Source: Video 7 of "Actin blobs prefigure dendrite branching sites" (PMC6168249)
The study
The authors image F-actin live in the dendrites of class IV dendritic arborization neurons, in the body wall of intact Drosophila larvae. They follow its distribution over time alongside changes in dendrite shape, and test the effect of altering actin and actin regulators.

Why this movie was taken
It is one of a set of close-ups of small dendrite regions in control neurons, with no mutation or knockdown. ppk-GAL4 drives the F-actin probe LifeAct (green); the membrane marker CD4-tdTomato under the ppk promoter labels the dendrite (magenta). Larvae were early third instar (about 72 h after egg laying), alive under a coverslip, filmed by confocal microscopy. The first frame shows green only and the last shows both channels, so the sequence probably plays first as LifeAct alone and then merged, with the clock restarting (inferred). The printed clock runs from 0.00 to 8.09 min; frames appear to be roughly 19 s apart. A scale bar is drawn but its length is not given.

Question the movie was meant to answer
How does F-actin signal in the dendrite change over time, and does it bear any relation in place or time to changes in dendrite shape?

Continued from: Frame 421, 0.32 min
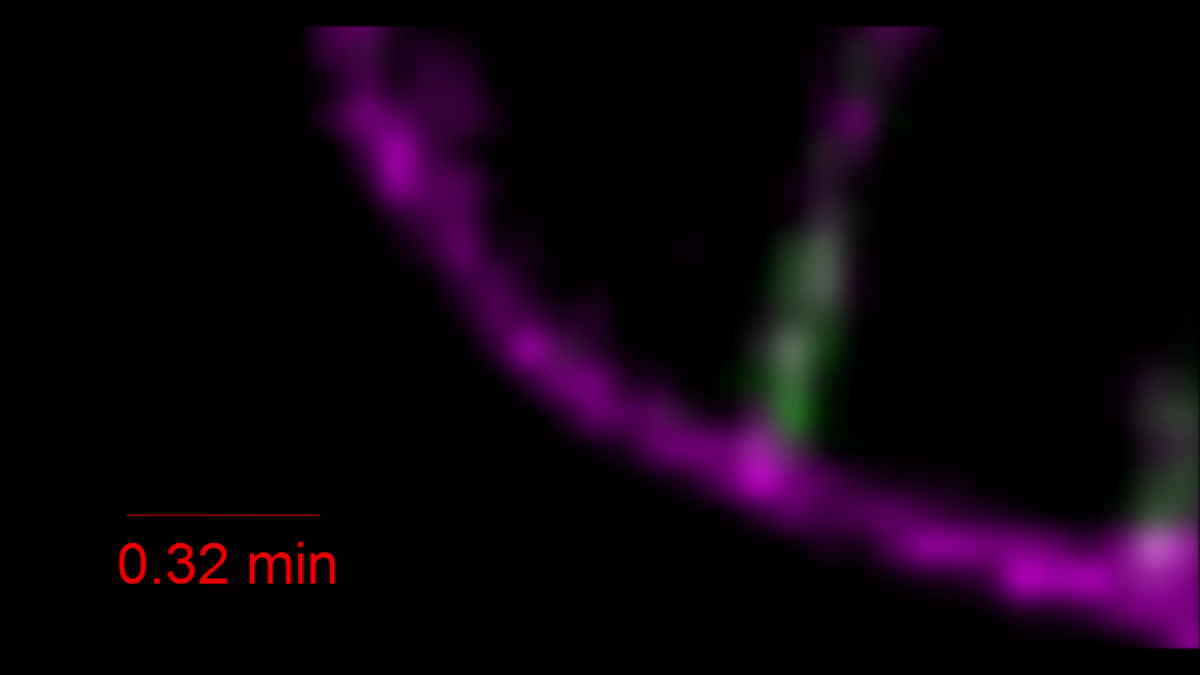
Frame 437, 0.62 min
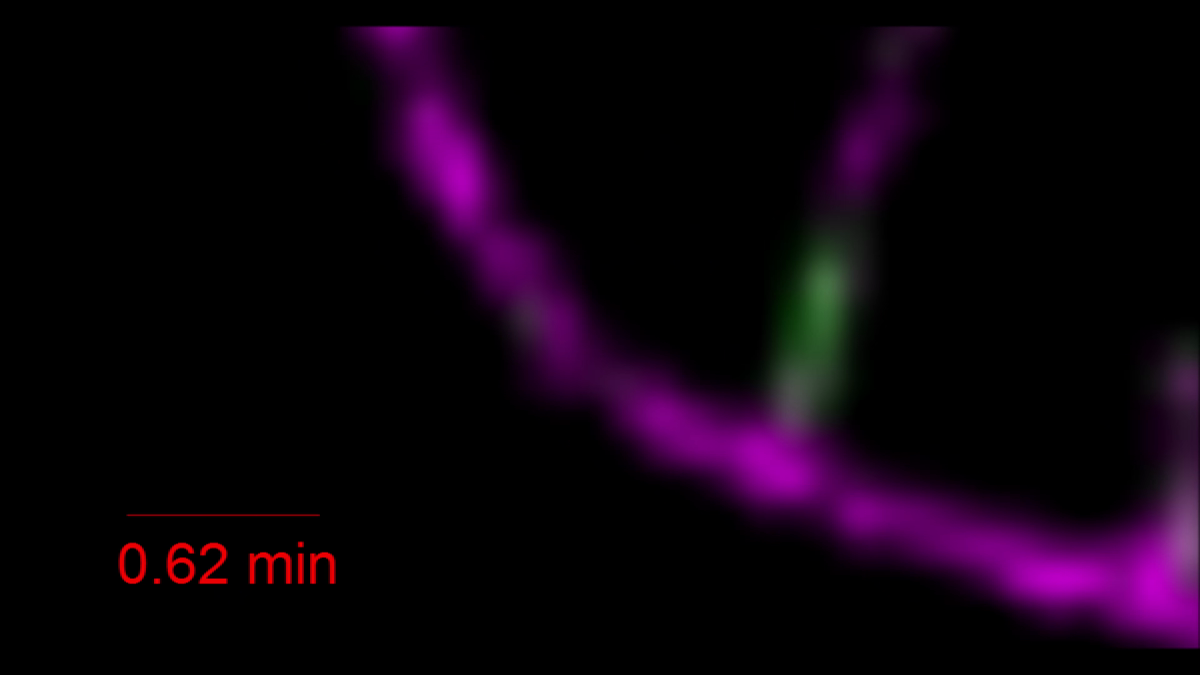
F-actin in the first side branch stays as a rod just above the junction, but its densest part now lies toward the rod's outer end, while LifeAct thins at the foot. CD4-tdTomato still runs through the junction and continues up the branch beyond the rod, so filaments are probably being assembled or gathered within a branch of stable length. Membrane signal is weak alongside the rod, which again argues that dense LifeAct does not simply mark more dendrite.

The parent is kinked where it curves toward the junction, with a small membrane corner on its outer side and a faint LifeAct patch just above it. This lies near the bend the rod later extends past, so it could be an early local actin site. However, the arbor has shifted again, and the kink may only be the parent bending. The inner bumps at 0.32 min have gone, supporting motion blur. No new branch is established.

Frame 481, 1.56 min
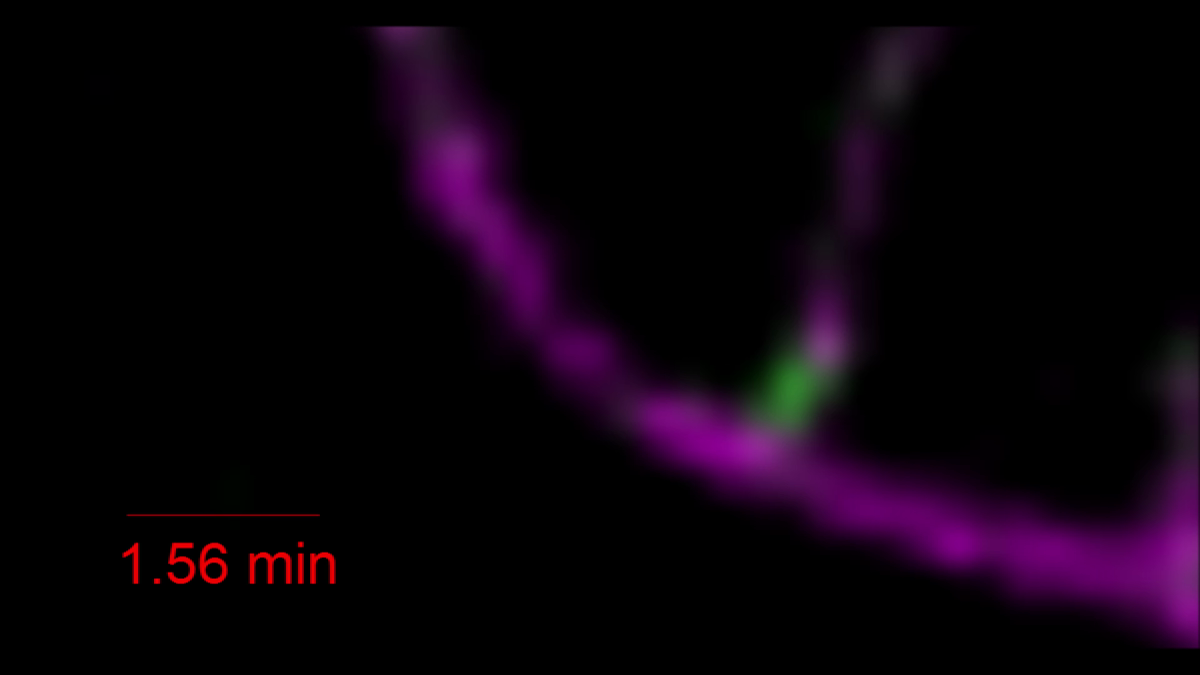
The F-actin pool in the first side branch condenses toward the parent dendrite while the branch persists. The rod keeps roughly its length until 1.25 min, with its densest part shifting between its foot and outer end. Within the next frame interval its outer half empties and a short, brighter pool remains at the foot. CD4-tdTomato still runs through the vacated stretch and beyond, with a membrane-rich spot at the pool's outer edge, so the membrane confirms that the earlier LifeAct shortening was not branch retraction. Filaments probably disassembled at the outer end while assembling or bundling near the junction; contraction of the network toward its foot would look the same.

The second side branch also loses LifeAct at its base by 1.56 min while its membrane stays. The parent's outer corner and LifeAct patch at 0.62 min vanish as it straightens into a smooth curve, so they were probably bending and a passing fluctuation, not an early branch site. No new branch is visible.

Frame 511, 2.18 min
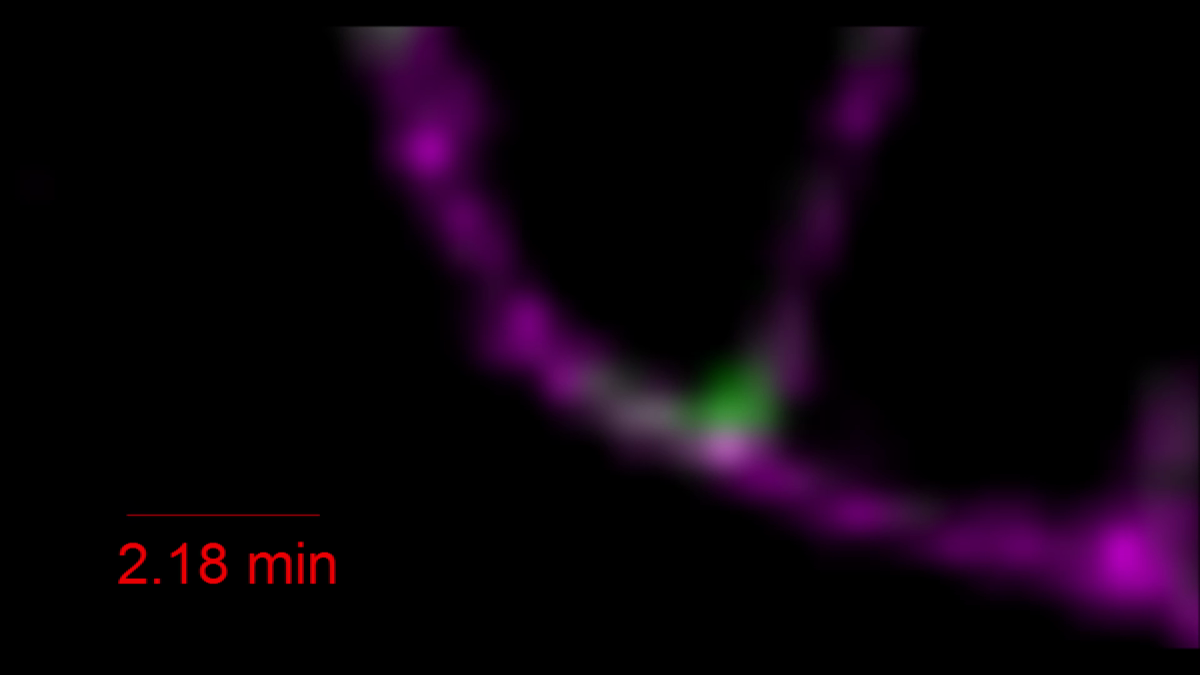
F-actin from the foot of the first side branch spreads through the junction into the parent dendrite, which until now held only weak, patchy F-actin, including a faint stretch beside the junction at 1.25 min. By 1.87 min LifeAct bends around the inner corner, linking the branch foot to a stretch of parent where it overlaps CD4-tdTomato. By 2.18 min the pool has rounded up in that corner, and a weaker tongue continues along the parent. The membrane shows that the parent was already there, so filaments entered existing dendrite rather than filling a new branch.

The side branch keeps its membrane as its foot loses LifeAct, again separating actin loss from retraction. Disassembly in the foot with assembly along the parent would produce this directional shift; filaments sliding around the corner would look similar. The rounded pool seems to protrude past the membrane, but the arbor moved and the channels may be offset, so no outgrowth is established.

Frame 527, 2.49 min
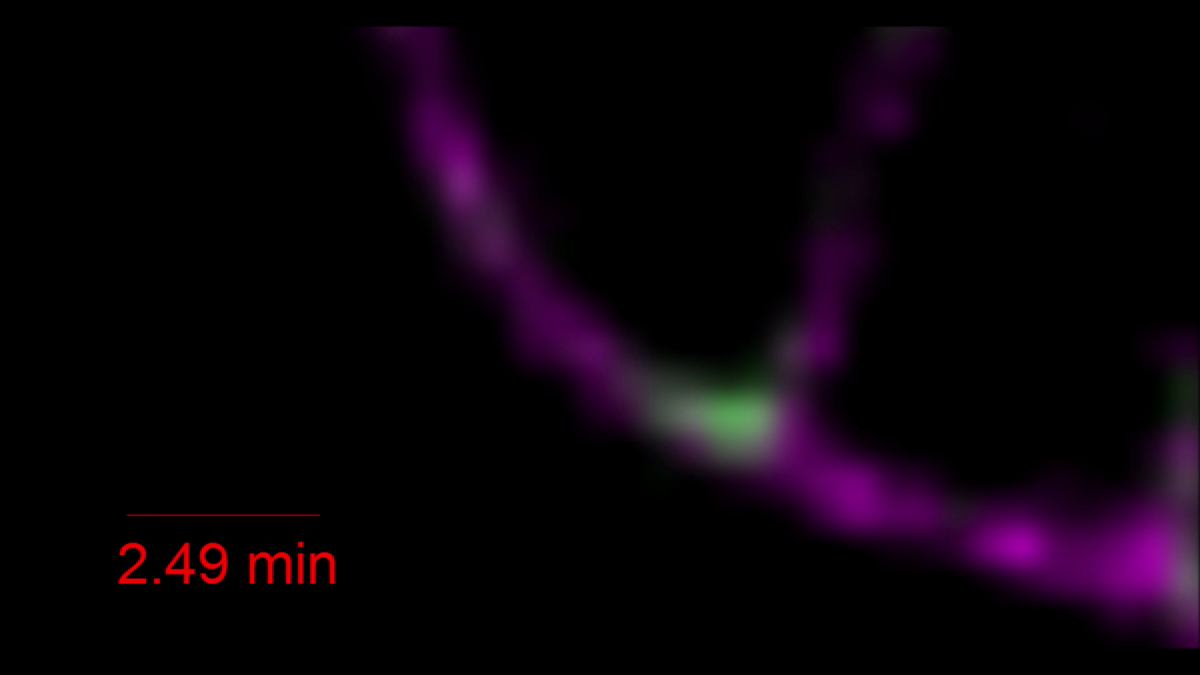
The F-actin pool settles into the parent dendrite beside the junction. At 2.18 min it sat in the inner corner, mostly off the membrane; now it lies along the parent and overlaps CD4-tdTomato, with a weaker tail pointing away from the junction. The apparent protrusion has therefore gone, so it was probably movement between channels or a passing bulge, not an outgrowth. The side branch keeps its membrane, with only faint LifeAct at its foot, so the actin shift still occurs without branch loss.

Farther along the parent, a separate faint LifeAct patch appears within existing membrane, while the accumulation higher up the parent has largely gone. F-actin may have moved toward the junction, or disassembled above and assembled here; one interval cannot separate these. The membrane shows no clear swelling at this patch, so actin appears there before any resolved shape change. LifeAct also strengthens at the base of the second side branch, although arbor movement could contribute. No new branch is visible.

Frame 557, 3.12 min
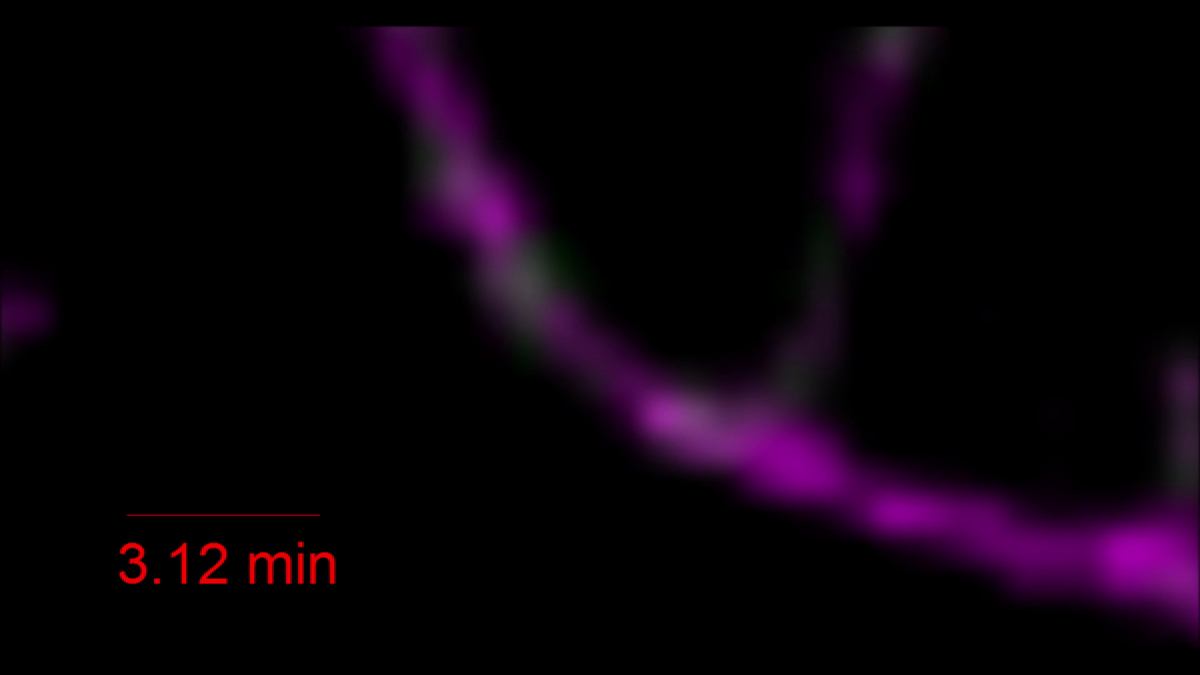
The F-actin pool in the parent dendrite partly dissolves beside the junction, and the parent keeps its membrane. LifeAct is still dense at 2.81 min, in a shorter pool, but by 3.12 min its peak has fallen to about half, leaving a weaker, broader pool that overlaps CD4-tdTomato. So large a loss within one frame interval fits rapid severing and depolymerization, or spreading of filaments, better than gradual bleaching. Farther along the parent, the faint patch persists and becomes clearer, with LifeAct on both sides of a membrane-rich spot. LifeAct there rises by roughly as much as the junction loses, so released actin could be feeding assembly, or filaments could have spread that way, but the timing alone cannot show either. Some of the patch's apparent shift toward the junction is probably arbor movement.

The lower part of the first side branch now shows only a thin, faint membrane thread, with faint LifeAct along it. It may be narrowing or slightly out of focus, but it still joins the parent, so this is not retraction. The membrane-rich swelling at the junction lacks dense LifeAct, and no new branch is visible.

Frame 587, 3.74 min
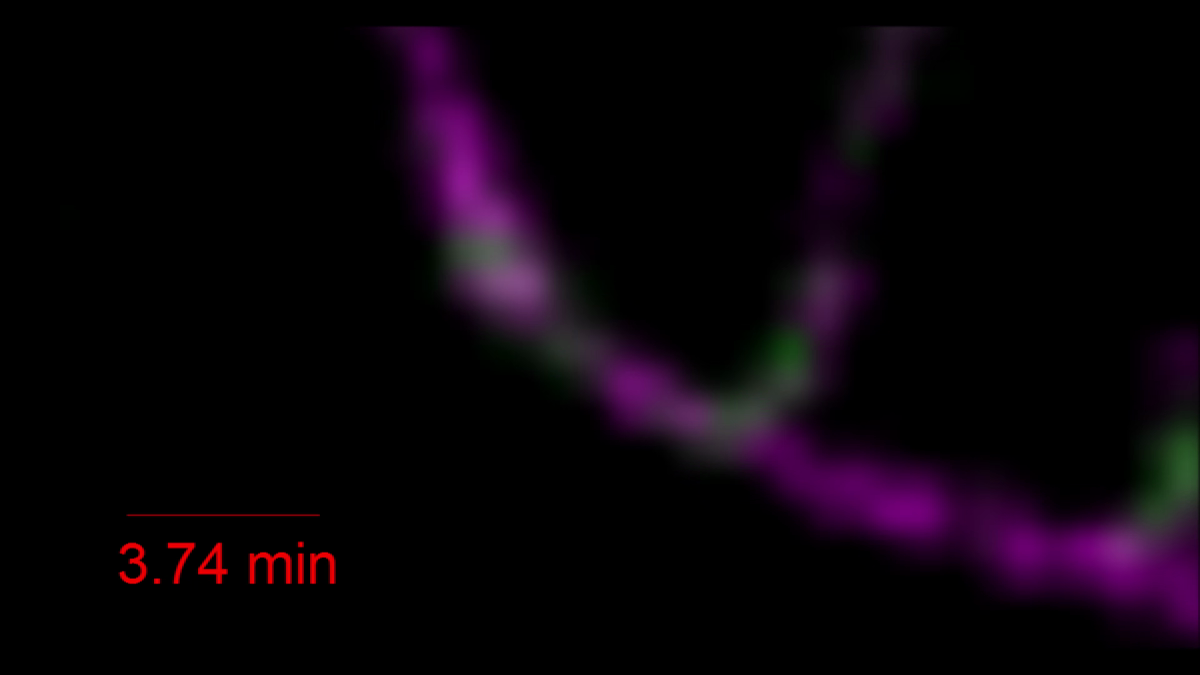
F-actin rebuilds through the foot of the first side branch and around the junction into the parent, reversing the loss seen by 3.12 min. LifeAct returns to the branch's lower stretch by 3.43 min, when a weak but continuous band already runs through the junction. By 3.74 min this band has strengthened and is densest just above the junction. New assembly along the band could account for this, or filaments from the branch could be moving toward the parent. CD4-tdTomato is also stronger again in the lower branch, so its thinness at 3.12 min was probably a brief narrowing or focus change, not the start of retraction.

In the parent, the LifeAct on both sides of the membrane-rich spot gives way to one main patch overlapping strong membrane, with a weak tail toward the junction. The dendrite looks slightly wider there, perhaps a local swelling or just blur. F-actin also builds at the second branch's base. No new branch is visible.

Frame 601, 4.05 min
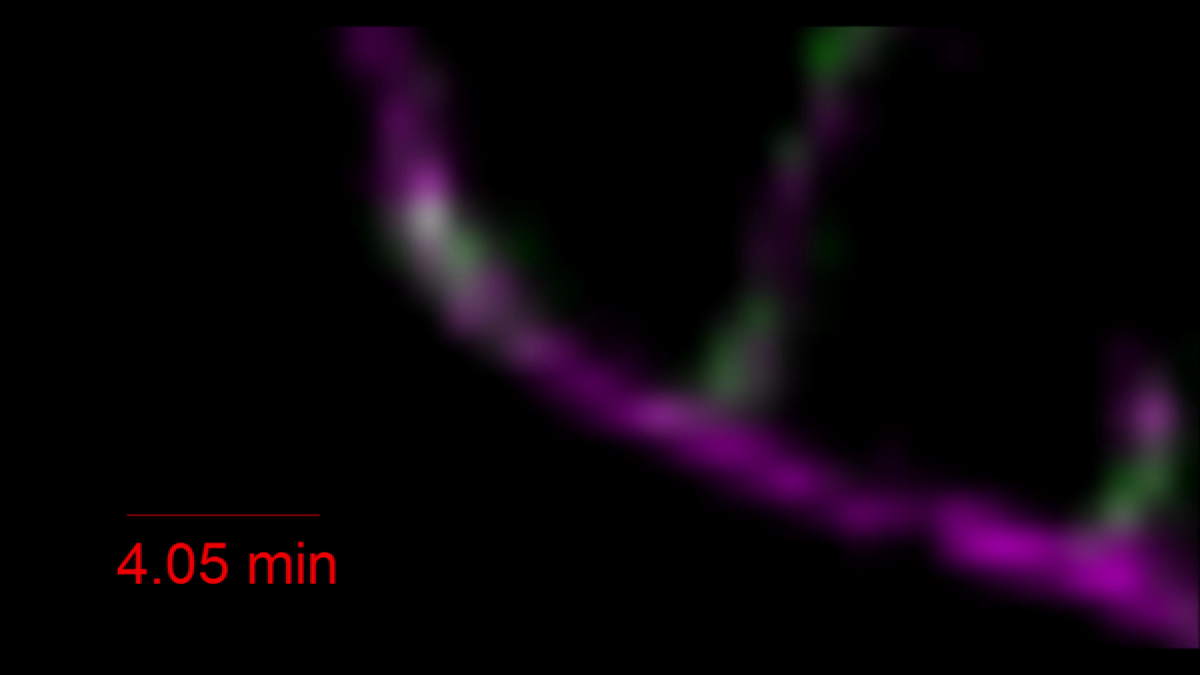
F-actin separates again into a pool at the foot of the first side branch and a patch in the parent, and the membrane shows that the dendrite between them stays whole. The LifeAct band that bent through the junction at 3.74 min is gone from the parent side, while CD4-tdTomato runs unbroken there. The gap seen in LifeAct alone at this time was therefore loss of filaments, not of dendrite; local disassembly, or withdrawal of filaments into the branch, would explain it.

The parent patch lengthens and brightens, most at its end away from the junction. CD4-tdTomato is also bright at that end, so focus or local thickness may add to the gain, but LifeAct is relatively stronger just beside it, which favours real assembly or gathering. The dendrite follows a smooth curve here without a distinct bulge, weakening the swelling suggested at 3.74 min. Faint LifeAct off the inner side has no matching membrane, so no new branch is established.

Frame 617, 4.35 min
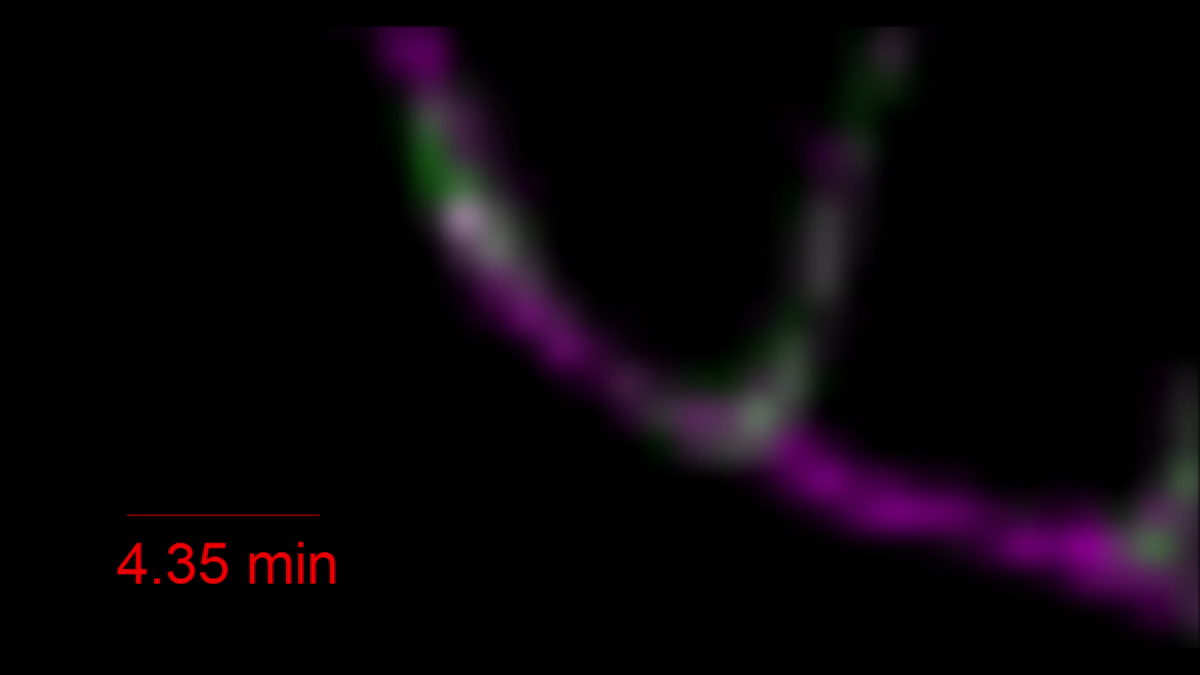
F-actin rebuilds inside the first side branch and re-enters the junction, all within dendrite that was already there. LifeAct and CD4-tdTomato now overlap in the branch's middle stretch, where membrane was visible but LifeAct nearly absent at 4.05 min. The refilling seen earlier in LifeAct alone was therefore renewed filaments in an existing branch, not regrowth. F-actin at the foot has also spread into the junction and a short way along the parent, by new assembly or by filaments sliding in from the branch.

The parent patch stays separate, with LifeAct-poor but membrane-rich dendrite between it and the junction. Its F-actin extends away from the junction, beyond a spot rich in both markers, suggesting assembly at that end. This extension lies along the membrane's outer edge, but the arbor has shifted and the parent now bends more sharply at the junction, so offset between channels could explain it. No new branch is established.

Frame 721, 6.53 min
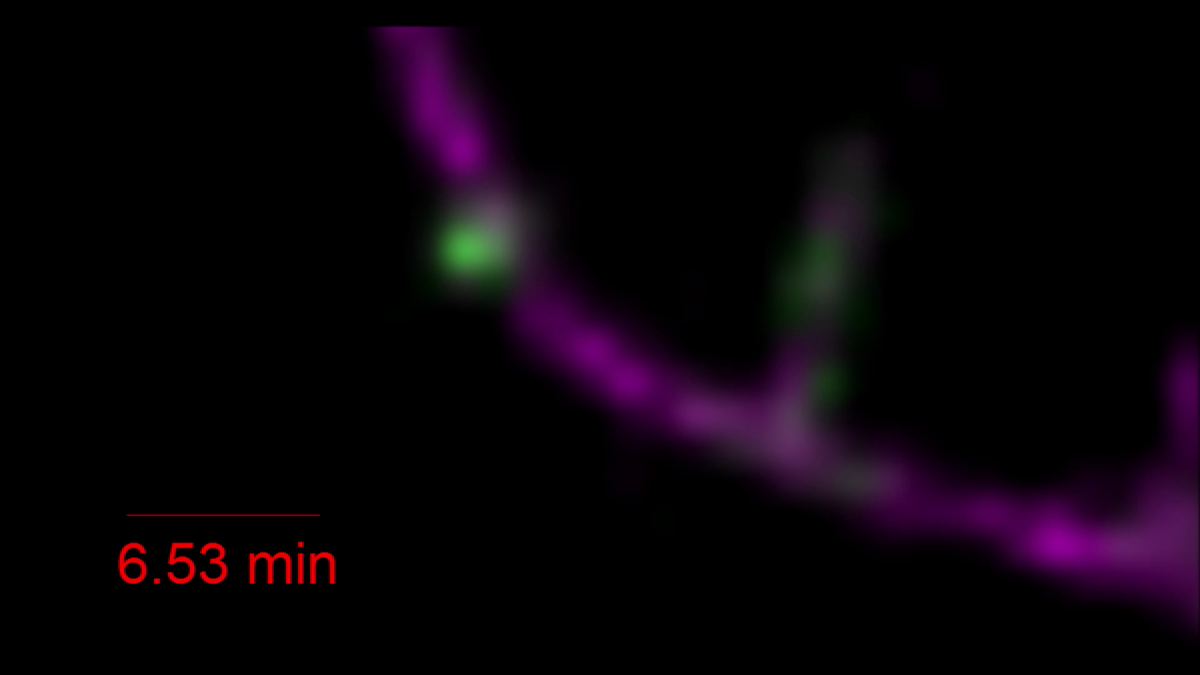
The first side branch now appears to retract. Its membrane ran beyond the field at 4.35 min, its tip comes into view by 5.28 min, and by 6.53 min the visible branch is about a fifth shorter. F-actin persists along the shortening branch while the dense pool at its foot dwindles, then spreads weakly into the parent on both sides. Lost tip support or contraction could drive this, although tilting out of focus is possible.

In the parent, the F-actin patch travels back and forth within a continuous membrane. It is farthest from the junction at 4.67 min, has moved roughly a scale-bar length toward it by 5.59 min, then re-condenses and draws away again from 5.91 min to end as a dense round spot at 6.53 min. No outgrowth forms while its densest part lies close to the junction at 5.59 min, so reaching that stretch is not enough. Repeated reversal argues against simple diffusion outward from one source; either transport or assembly on alternating sides could cause it. The spot now sits on the parent's outer side, where CD4-tdTomato along the parent is weak, so it is not simply extra membrane. It could mark an incipient outgrowth, but channel offset remains possible and no membrane branch is resolved.

